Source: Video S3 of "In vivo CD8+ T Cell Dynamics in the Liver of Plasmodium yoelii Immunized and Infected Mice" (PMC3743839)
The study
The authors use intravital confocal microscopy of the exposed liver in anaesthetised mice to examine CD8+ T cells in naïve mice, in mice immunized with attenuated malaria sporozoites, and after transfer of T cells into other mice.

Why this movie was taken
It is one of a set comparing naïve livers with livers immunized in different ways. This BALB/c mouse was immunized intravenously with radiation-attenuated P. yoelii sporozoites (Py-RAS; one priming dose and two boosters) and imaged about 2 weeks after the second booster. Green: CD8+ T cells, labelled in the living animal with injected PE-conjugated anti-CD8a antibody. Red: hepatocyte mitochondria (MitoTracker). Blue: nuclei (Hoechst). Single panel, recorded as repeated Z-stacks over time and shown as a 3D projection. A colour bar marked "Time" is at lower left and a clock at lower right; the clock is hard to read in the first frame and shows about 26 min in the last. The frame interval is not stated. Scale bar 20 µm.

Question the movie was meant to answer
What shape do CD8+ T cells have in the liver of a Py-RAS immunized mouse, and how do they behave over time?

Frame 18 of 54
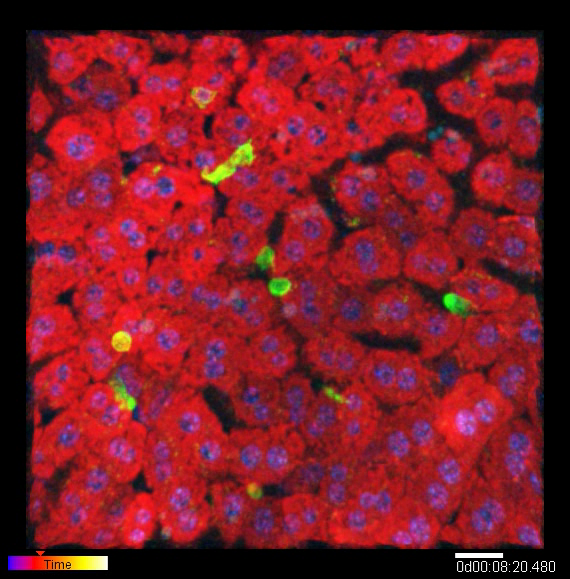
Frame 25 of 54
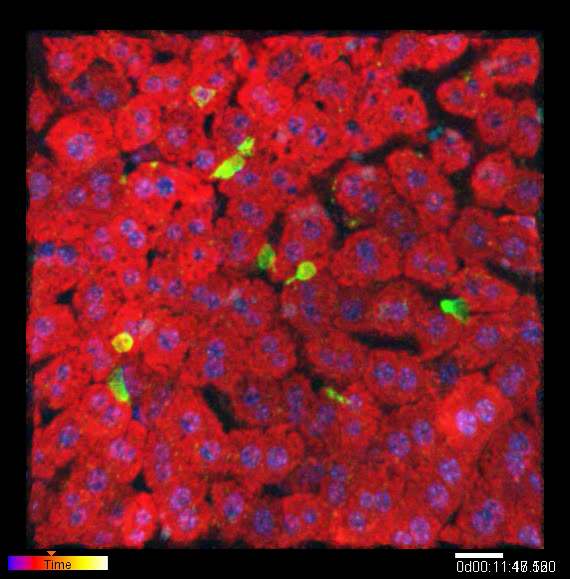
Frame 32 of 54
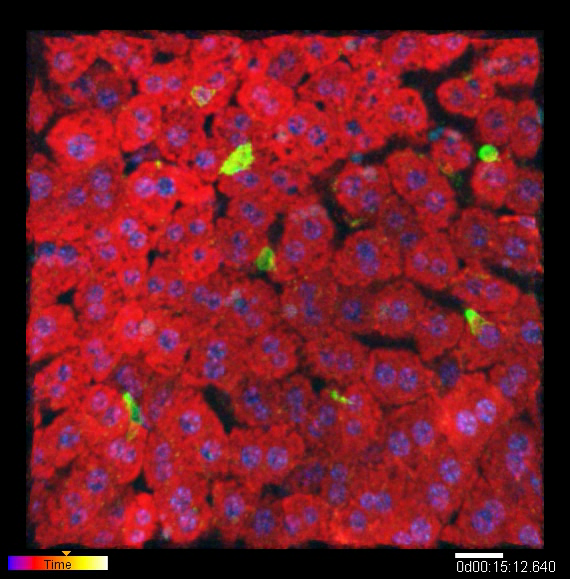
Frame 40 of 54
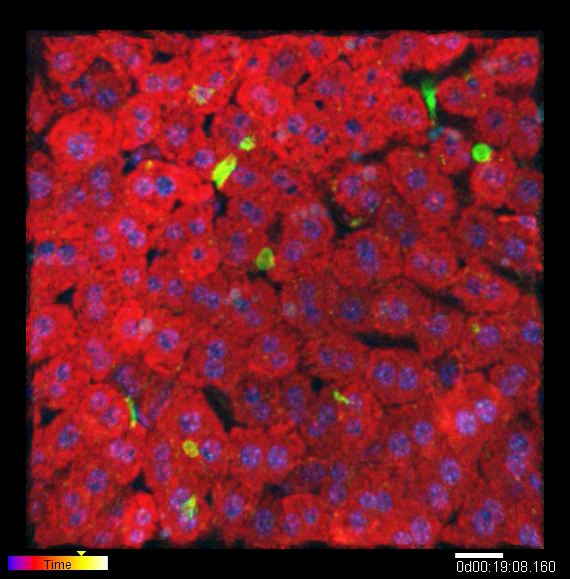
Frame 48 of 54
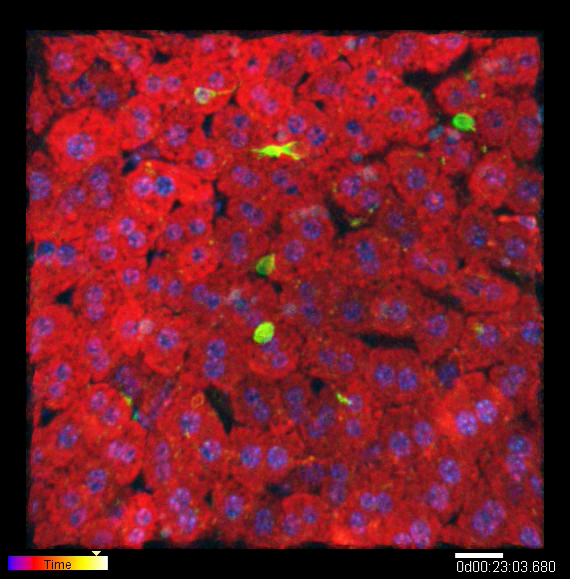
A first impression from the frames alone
The one-image chain of CD8a outlines may be one T cell moving fast during a single Z-stack, probably the tailed cell breaking loose. Seen: at 13:44 the tailed cell sits tethered on a hepatocyte. In the next volume (about 14:43) it is gone, and a CD8a-positive body roughly 30 µm long plus two ring outlines fills the adjacent sinusoid. The lower tip of the long body lies within about one cell diameter of the tailed cell's last site. Specks remain along the old tail, and the chain is gone by 15:12. The notes read these as passing cells and did not link them to the tailed cell. Inference: a surface-labelled cell that moves while the stack is scanned is sectioned at successive places, giving separate rings and a smear. The chain, about 40 µm along its path, would then be a sub-minute record of detachment at 40 µm/min or more. A faint trace by the next hepatocytes at 15:12, followed by the fast crawler, could be the same cell re-adhering. Alternatives are a real train of several cells or one flow-stretched cell.

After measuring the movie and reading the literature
One fast T cell drawn many times over
In a mouse liver movie, what looks like a 50-micrometre chain of immune cells is most likely one T cell recorded several times as it moved quickly along a blood channel during a single slow 3D scan, possibly a cell that had just let go of its perch.

The raw slices that would settle this are not public, so two steps below are inference. What is seen: a CD8+ T cell that had crawled in a liver sinusoid, trailing a tail, is missing from one volume, and in that same volume a chain of CD8a outlines fills the neighbouring channel; by the next it is gone. This happened once, in 1 of 27 volumes. Frames come in duplicate pairs, so volumes are 58.88 s apart, and the chain is about 50 um long, not 40.

The best reading is one cell drawn several times. A stack is collected slice by slice, so a moving cell with a stained surface leaves a ring at each place it was cut. The chain has a nearly empty ring and a body crossed by overlapping arcs about 6 um apart, with only moderate regularity. Its signal is 3.3-3.6 times that of the tailed cell, within the 2.3-4.3 times that a simulated single moving cell gives.

Three of four other stack movies show such traces. The clearest is S6: a sitting cell appears with two fainter copies in one volume, then only at a new place 25 um away. S1, a naive liver, has a ribbed one-volume smear followed by a newly bright cell. S2 has a row of six faint rings in one volume, which could also be several cells. S7's cell stays put. Thus the trace is not specific to immunization. Single-plane S4 shows single rings, and one cell there sits still for over 20 s, turns pear-shaped and leaves.

Was it the tailed cell? Slightly more likely than not. The chain's tip is about 8 um from its old site, already empty. But direction is unknown, a passing cell could have coincided with its loss, and of seven attached cells lost during the movie only this one has a chain. A hollow outline alone proves little, since a stationary one exists here. The suggested re-adhesion as a later crawler has no joining track.

If one cell made the chain, it moved at 50 um/min or more, while the paper's Py-RAS tracks reach only about 17. Blood carriage is inferred; flow was not measured and the cause of release is untested. The paper mentions bloodstream-speed cells in naive mice, and later work states that liver CD8 T cells float as well as crawl. This is a new case of known behaviour, and a warning against reading such chains as cell trains.

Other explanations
Train of several T cells, about 9%: spacing near one cell width and 3.3-3.6 times signal fit; overlapping arcs and empty ring fit less well; not excluded without slices.
One flow-stretched cell, about 4%: fits the long body, not the separate rings or arcs.
One fast cell unrelated to the tailed cell, about 30%: passing by chance or knocking it off; not excluded.
Tissue slip, under 1%: neighbour fixed.
Decoding ghost, under 2%: the file has paired frames and a copied first frame, but no other volume contains this shape.

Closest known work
PMC10556561 (opened) is nearest: it states, citing the group's liver study (not opened), that liver CD8 T cells crawl or float with blood, giving rapid large displacements. Same: fast displacement in sinusoids. Left as new: only a possible switch of one tailed cell, caught inside a single stack.
PMC7527534 (opened): review; effector-memory CD8 cells move freely with brief contacts, resident cells crawl. No release event in passages read.
PMC9580869 (opened): no match for float, flow, detach, displacement.
PMC3743839 (source, opened): bloodstream-velocity cells in naive mice only.
Multiple images of objects moving during a Z-stack are established imaging knowledge; my one search for it found no leukocyte paper.

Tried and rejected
Counting cells by signal: one moving cell gives 2.3-4.3 times its resting signal in simulation. Nuclei: not informative. Regular spacing as proof: weakened by jitter. Hollow ring as a sign by itself: a stationary outline is hollow too. Re-adhesion as the later crawler: the faint trace at 15:12 and the crawler in frame 34 are real but lie about 40 um or more from the chain with no joining track; unsupported. Chain at every cell loss: fails, 1 of 7. My earlier statement that S2 shows no such event was wrong: it came from small odd-numbered frames; the row is in frames 10-11.

